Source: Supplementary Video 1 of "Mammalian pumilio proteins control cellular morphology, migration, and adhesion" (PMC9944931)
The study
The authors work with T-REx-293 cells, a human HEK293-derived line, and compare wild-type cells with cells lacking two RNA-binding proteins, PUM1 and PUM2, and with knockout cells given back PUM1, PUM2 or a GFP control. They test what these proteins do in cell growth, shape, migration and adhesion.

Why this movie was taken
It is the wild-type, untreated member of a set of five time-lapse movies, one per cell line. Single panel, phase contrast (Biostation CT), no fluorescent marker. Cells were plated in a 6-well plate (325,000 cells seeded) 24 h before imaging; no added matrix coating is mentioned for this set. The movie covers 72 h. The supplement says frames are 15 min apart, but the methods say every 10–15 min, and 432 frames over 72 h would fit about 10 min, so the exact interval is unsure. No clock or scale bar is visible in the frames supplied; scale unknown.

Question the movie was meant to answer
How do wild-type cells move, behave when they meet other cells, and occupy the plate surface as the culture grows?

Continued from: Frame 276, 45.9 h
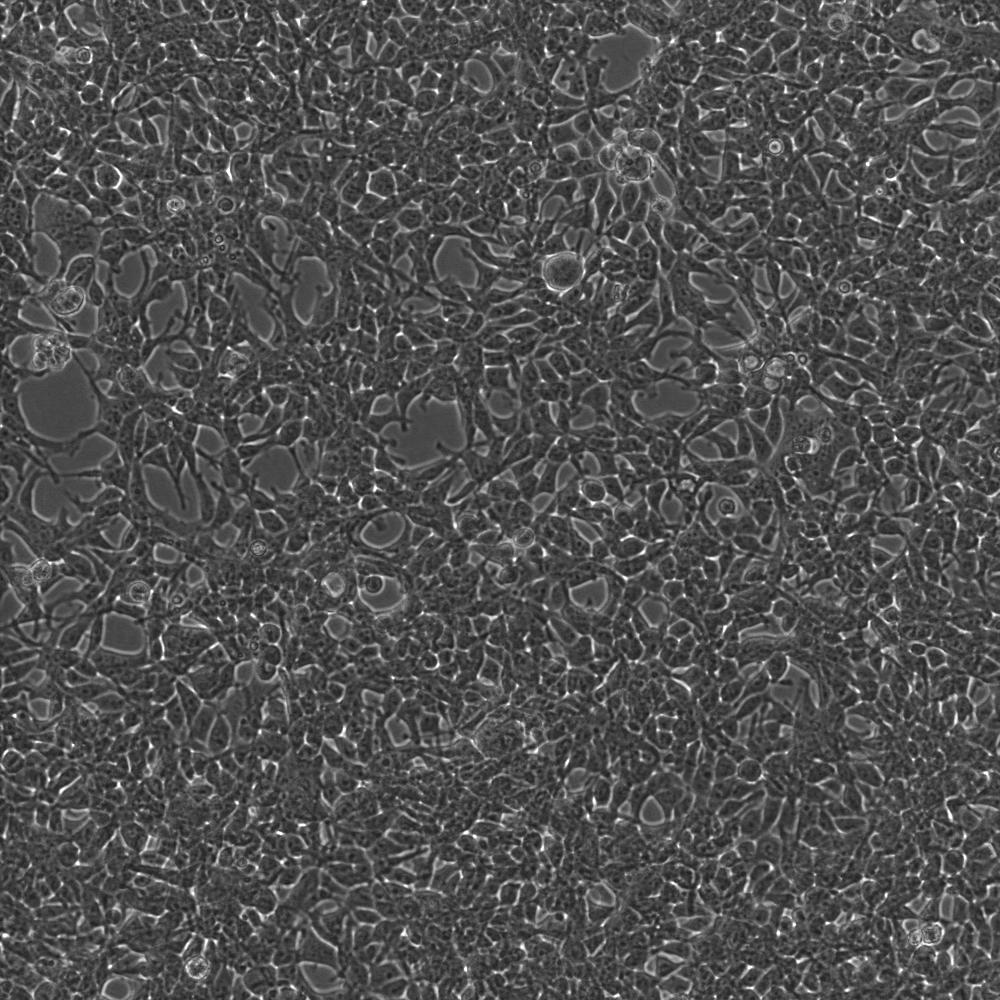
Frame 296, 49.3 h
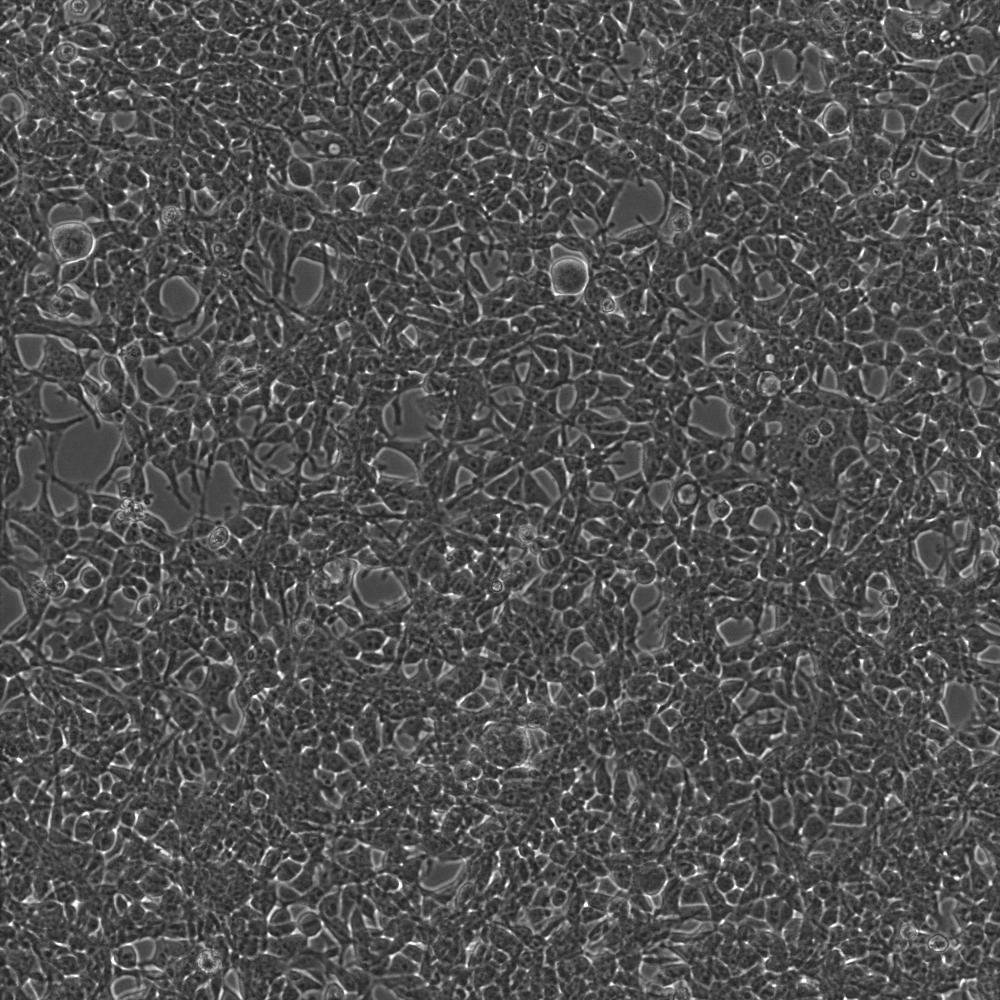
The wild-type sheet now stretches and relaxes around large cells while closing most neighbouring gaps. Right of centre, the vesicle-rich cluster becomes a ruffled mass by 47.1 h, with elongated neighbours fanning into it as though pulled inward. It fades by 48.8 h, leaving small round bodies among less stretched cells. A contracting giant that respreads or dies would fit; its fate is unresolved. Beside it, a gap opens by 46.4 h at the inclusion-bearing giant's edge, and the giant covers it with a thin margin by about 47.1–47.6 h, showing how fast a large lamella can reseal the sheet.

The lobed upper-centre cell becomes rounder, then flattens by 47.6 h; a new gap opens nearby by 48.8 h. The smooth sphere below it persists, suggesting delayed mitosis or stress. At the left, the lobed inclusion-bearing cell flattens again by about 46.3 h and bridges the border of its opening, so it recovered rather than died, again without clearly separated daughters. Another broad cell at the left rounds between about 48.8 and 49.3 h.

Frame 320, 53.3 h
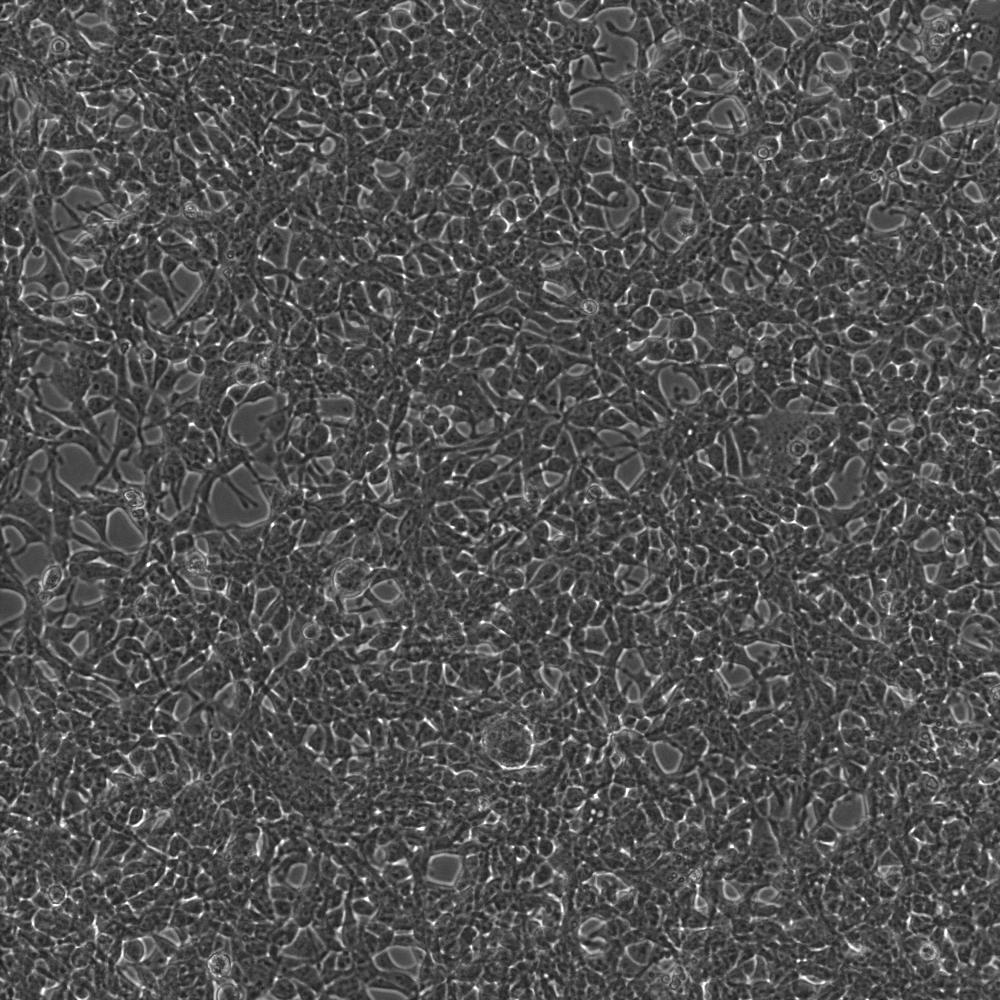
The wild-type giant cells regain adhesion after rounding. The upper-centre sphere, first seen at about 45.4 h, holds until at least 50.6 h, then becomes smaller and lobed by 51.3 h and merges with the flat sheet by about 52.6 h. The left-hand sphere stays round until about 51.3 h, turns irregular by 52.0 h and flattens by 53.3 h. Lobing followed by respreading again fits slow or failed division better than death, though nuclei and daughters remain unresolved.

Around them, crawling cells close the large upper-centre gap and the central opening, and split the left-hand openings with slender bridges. New gaps appear near the top and beside the inclusion-bearing giant, so near-confluence has not ended the tug between traction and junctions.

The old granular body re-forms a compact, sharply rimmed mound between about 50.6 and 52.6 h, so my dispersal-or-overgrowth reading no longer holds. It may be a contracting giant or a multicellular cluster.

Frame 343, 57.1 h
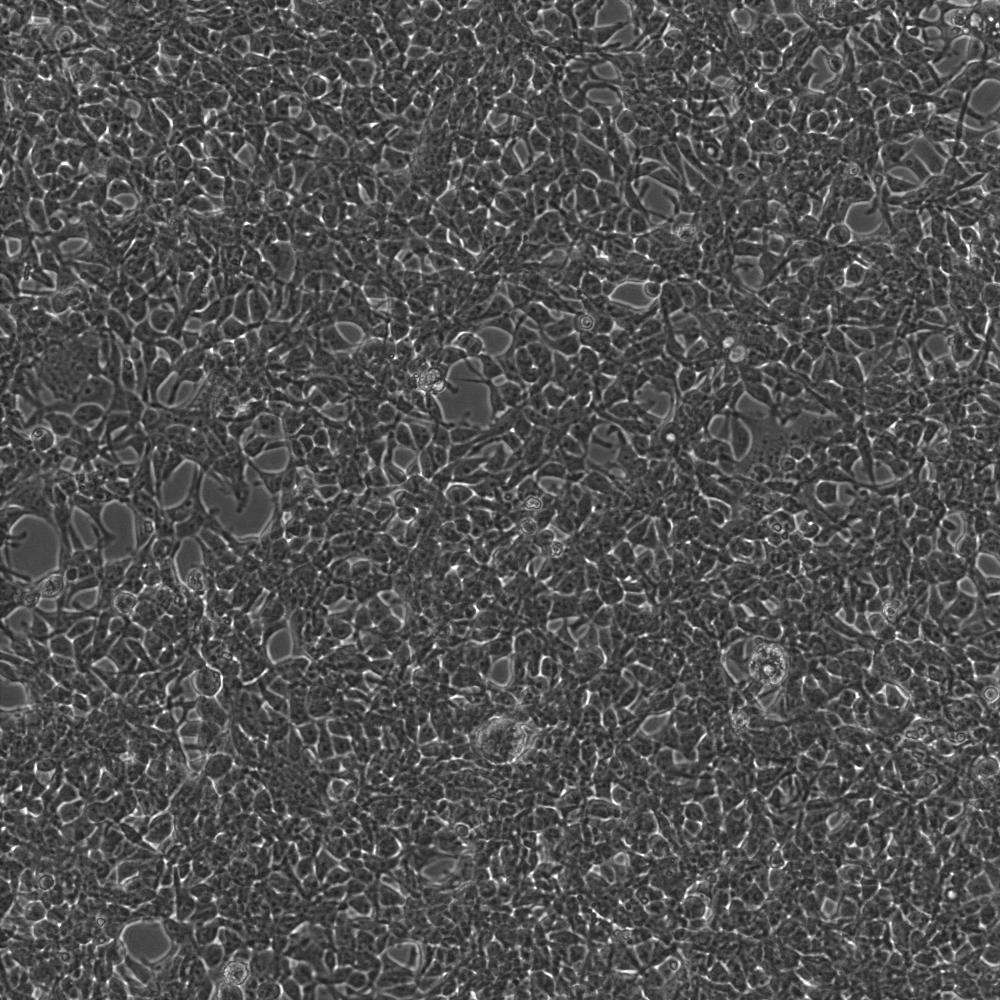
The wild-type sheet is now nearly confluent, yet single cells losing their hold can still tear it. Just above the centre, a bubbly cluster appears by 54.0 h among cells that were closely joined. A gap opens beside it, widens by 54.6 h and persists to 57.1 h. A cell contracting or dying there probably let neighbours' tension pull the edges apart; tearing first and damage second is also possible. Smaller vesicular bodies appear below by 54.6 h without a comparable hole.

Farther right and lower, a large vacuole-filled body becomes conspicuous between 56.5 and 57.1 h beside a pocket. It could be a giant cell rounding or a stressed cell, with fate unknown.

Neighbours mostly close the large gaps near the top and several in the lower sheet, but the left-hand openings stay wide, with only short protrusions reaching into one. Crowding probably helps repair where cells are densest. The old granular mound stays compact, its surroundings increasingly ruffled and bright.

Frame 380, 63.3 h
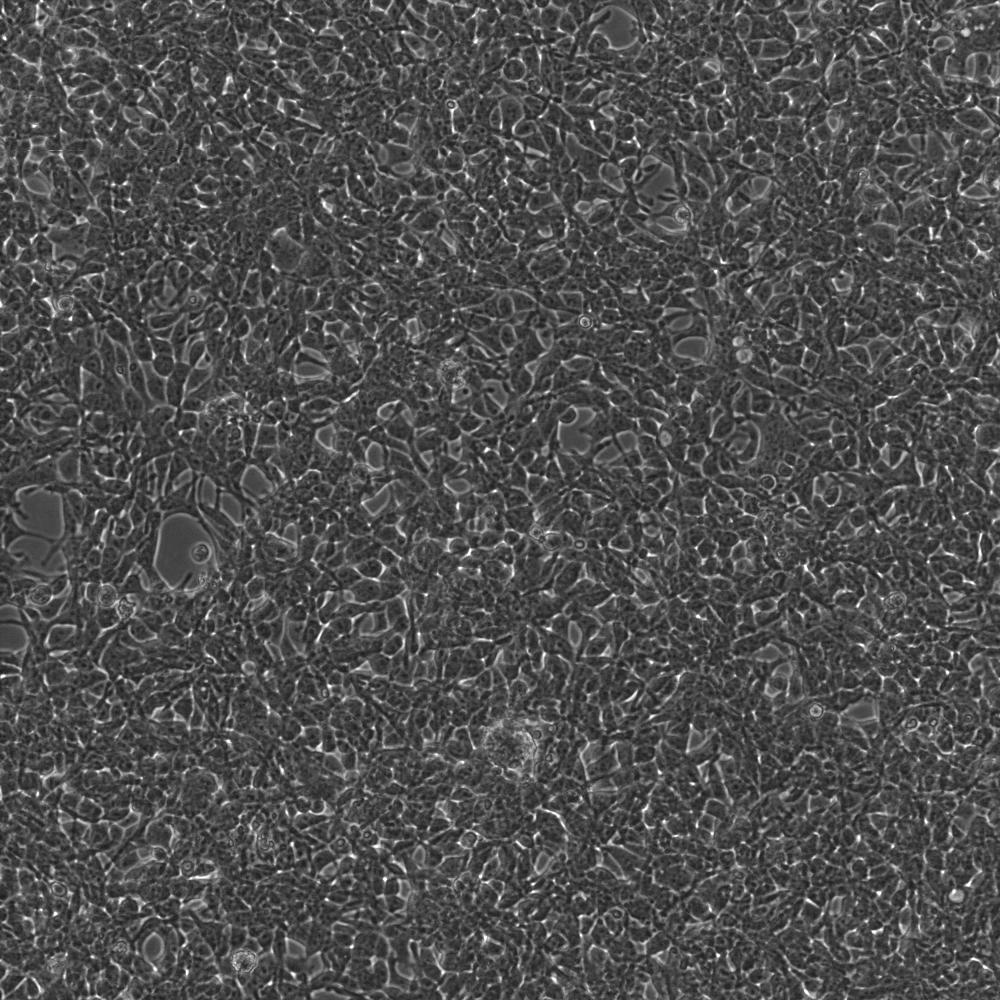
The wild-type sheet reseals its most recent tear while tension keeps one weak spot open, so near-confluence still means local give and take. Just above the centre, slender cells cross the gap beside the bubbly cluster from about 58.1 h and have filled it by about 61 h. The cluster itself rounds into a compact body by 59.1 h and looks lower and granular by 63.3 h. That could be respreading or breakdown, but either way the damage I linked to this tear did not prevent repair. A new gap just below opens by about 57.5–58.1 h and closes by about 60.5 h.

At the left, the fingers noted at 57.1 h lengthen into bridges that split their opening by 60–61 h, while the pocket beside it widens steadily until about 61.3 h. The bridging cells probably shift load onto its margin. A round body appears inside it at 63.3 h, perhaps a loosely attached cell.

The vacuole-filled body at the right is no longer conspicuous by 58.1 h, its fate unclear. The old granular mound persists.

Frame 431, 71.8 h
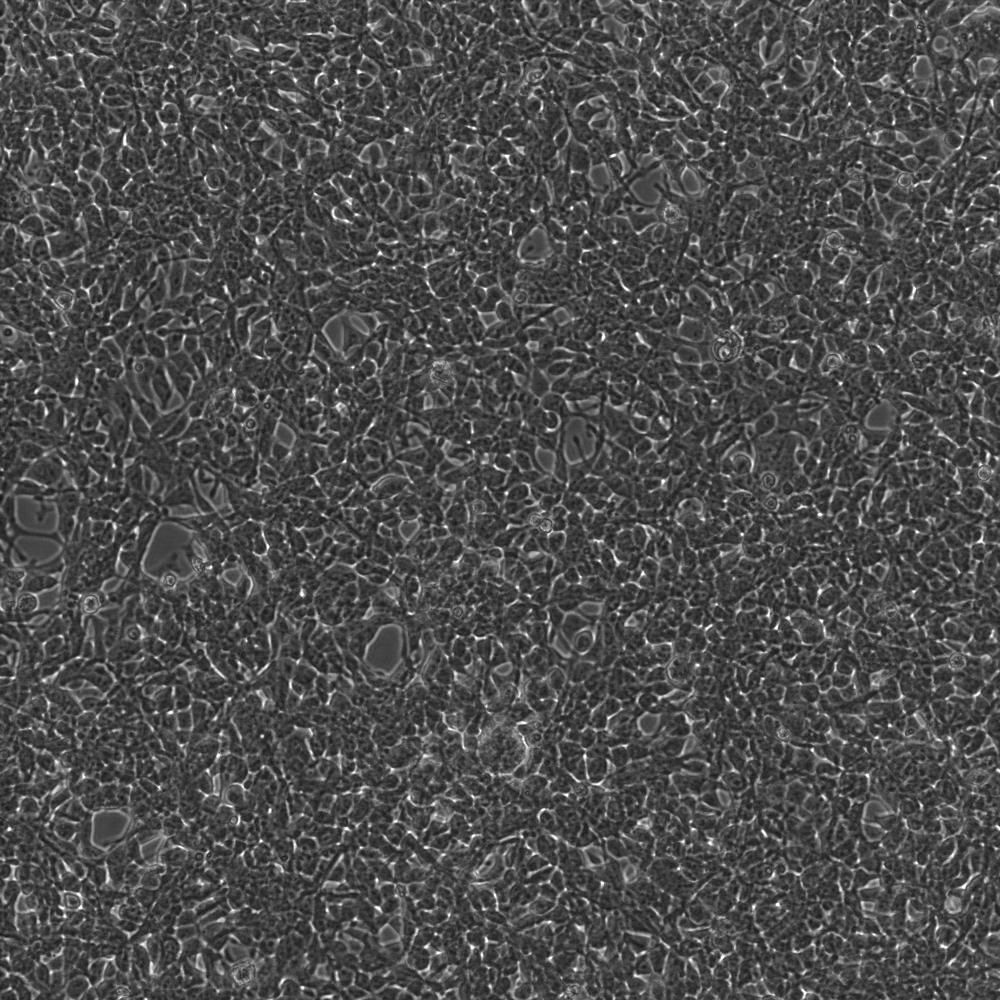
The wild-type culture ends as a crowded, nearly confluent sheet that still opens and reseals small tears. Between the remaining openings, cells pack into finer cobblestones, especially on the right, probably because continued division crowds them and limits spreading. Neighbours close the opening at the top by about 67.5 h and the one at the lower right by about 69.0 h. A fresh gap below the centre appears by 66.2 h and is resealed by 69.0 h, so repair can take only a few hours.

Tension still finds weak sites: a gap left of the granular mound opens by 69.0 h and widens, and another appears at the lower left between 70.5 and 71.8 h. The left-hand pocket widens until about 66.2 h, then narrows, so its growth was not one-way; the bridged opening beside it stays open. A large vesicular body is evident by 70.5 h near the inclusion-bearing giant, its fate unknown. The old mound persists but looks lower and less bright.

Overall, wild-type cells occupy the plate by merging, remodelling contacts and filling gaps, with proliferation probably supplying the density.

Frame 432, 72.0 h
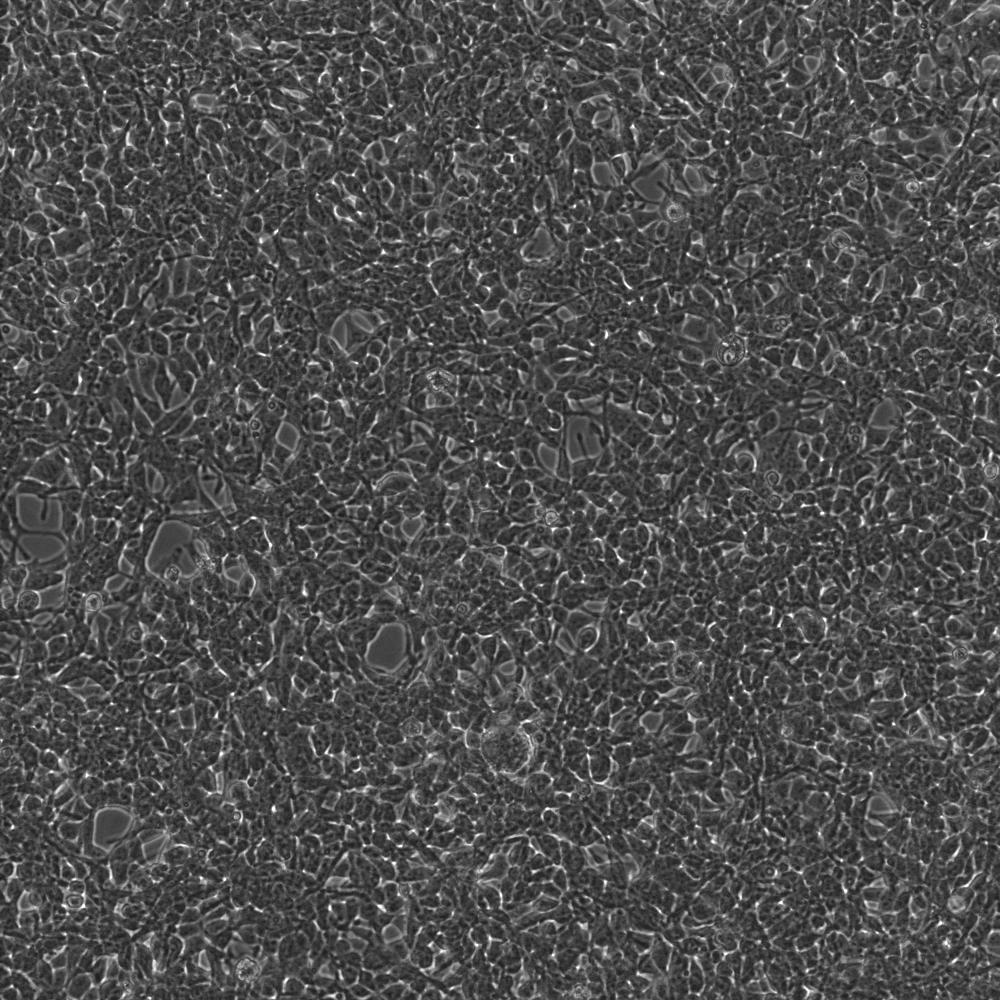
The wild-type sheet stays nearly confluent to the end, and this last short interval brings only local edge movement. At the left, a cell pushes a blunt protrusion into the pocket holding the round body, while the bridged opening beside it remains. The small gap above the centre narrows as neighbouring edges move inward, which fits actin-driven crawling. The gap left of the granular mound changes outline but neither closes nor clearly widens, so traction and adhesion there are probably close to balance for now. The small openings near the upper right hold or shrink slightly, so no new tear is evident there.

The old mound keeps a rounded, distinct rim, so the lowering I noted at 71.8 h is not a collapse. The vesicular body near the inclusion-bearing giant persists. No clear division is resolved here, so the link between proliferation and final density remains an inference.

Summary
Wild-type T-REx-293 cells fill the plate by coupling spreading, reversible cell–cell adhesion and growth. At 0 h, cells are rounded or grouped in compact islands and cover about a fifth of the field. Islands meet, merge or separate during 0–12 h, while mounded cells flatten. From 12 to 25 h, tight groups loosen into chains of elongated cells, and by 24.6 h a branching network covers roughly four-fifths of the field around large open areas. Bridging cells divide these areas into smaller pockets by 35.7 h, when coverage is about 95%, and leave a porous sheet by 49.3 h. The culture is nearly confluent and finely cobblestoned by 72 h, yet tears still open and reseal.

Protrusions presumably use actin and integrins to advance and grip, while cadherin junctions resist actomyosin traction; none is labelled. The many more cells at 24.6 h, and the later packing, cannot come from spreading alone. Isolated round cells visibly become pairs at about 9–10 h, so division probably supplies most of them, with entry from outside the field possible. Giant cells repeatedly round, become lobed and respread.

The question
The movie answers it partly, though coverage is clear. Cells move as islands, chains and short-lived singles, with no evident shared direction. Contact often ends in lasting cohesion, but some islands separate, one pair separates and rejoins, and tethers break (0–12 h; 26.7–28.4 h). The cells occupy the plate by merging, bridging and subdividing open space, then packing more densely (0, 24.6, 35.7, 49.3 and 72 h). Filling is uneven: traction reopens gaps even near confluence (54–72 h).

Speed, persistence and division rate were not measured, and the uncertain frame interval limits any rates. One field of one cell line cannot show what PUM1 or PUM2 contributes; that requires the companion movies.

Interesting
1. *Giant-cell cycles.* Broad cells become smooth spheres, then lobe, then flatten within about an hour without clearly separated daughters (about 21–24, 25–31, 34–36, 40–43 and 45–53 h). The sphere lasts from under an hour to more than five. A smaller spindle cell does the same at 31–36 h. This could be failed cytokinesis in polyploid cells, one known source of polyploid human cells (PMC6721694). I am confident of the cycle, less so of mitosis; reversible contraction remains possible. Live H2B and tubulin reporters, with ploidy measurement, would test it.

2. *Smooth-edged late gaps.* Several openings at 49.3 and 72 h have rounded, smooth margins, some crossed by slender cells, unlike the jagged edges at 24.6 h. Marginal actomyosin tension could set this shape. The shape is clear, the mechanism a guess. Phospho-myosin staining, laser cutting of margins and mild blebbistatin would test it.

3. *Persistent granular mound.* A patch on the lower sheet's flank contracts at about 13.2 h as a gap opens beside it, and is a compact granular body by 14.2 h. It fades from about 38 h, becomes compact again by about 52 h and remains at 72 h. I am fairly sure of persistence at this site, unsure of identity: giant cell, multicellular cluster, debris or a fluid-lifted dome. Confocal membrane and nuclear imaging with a viability dye would distinguish them.

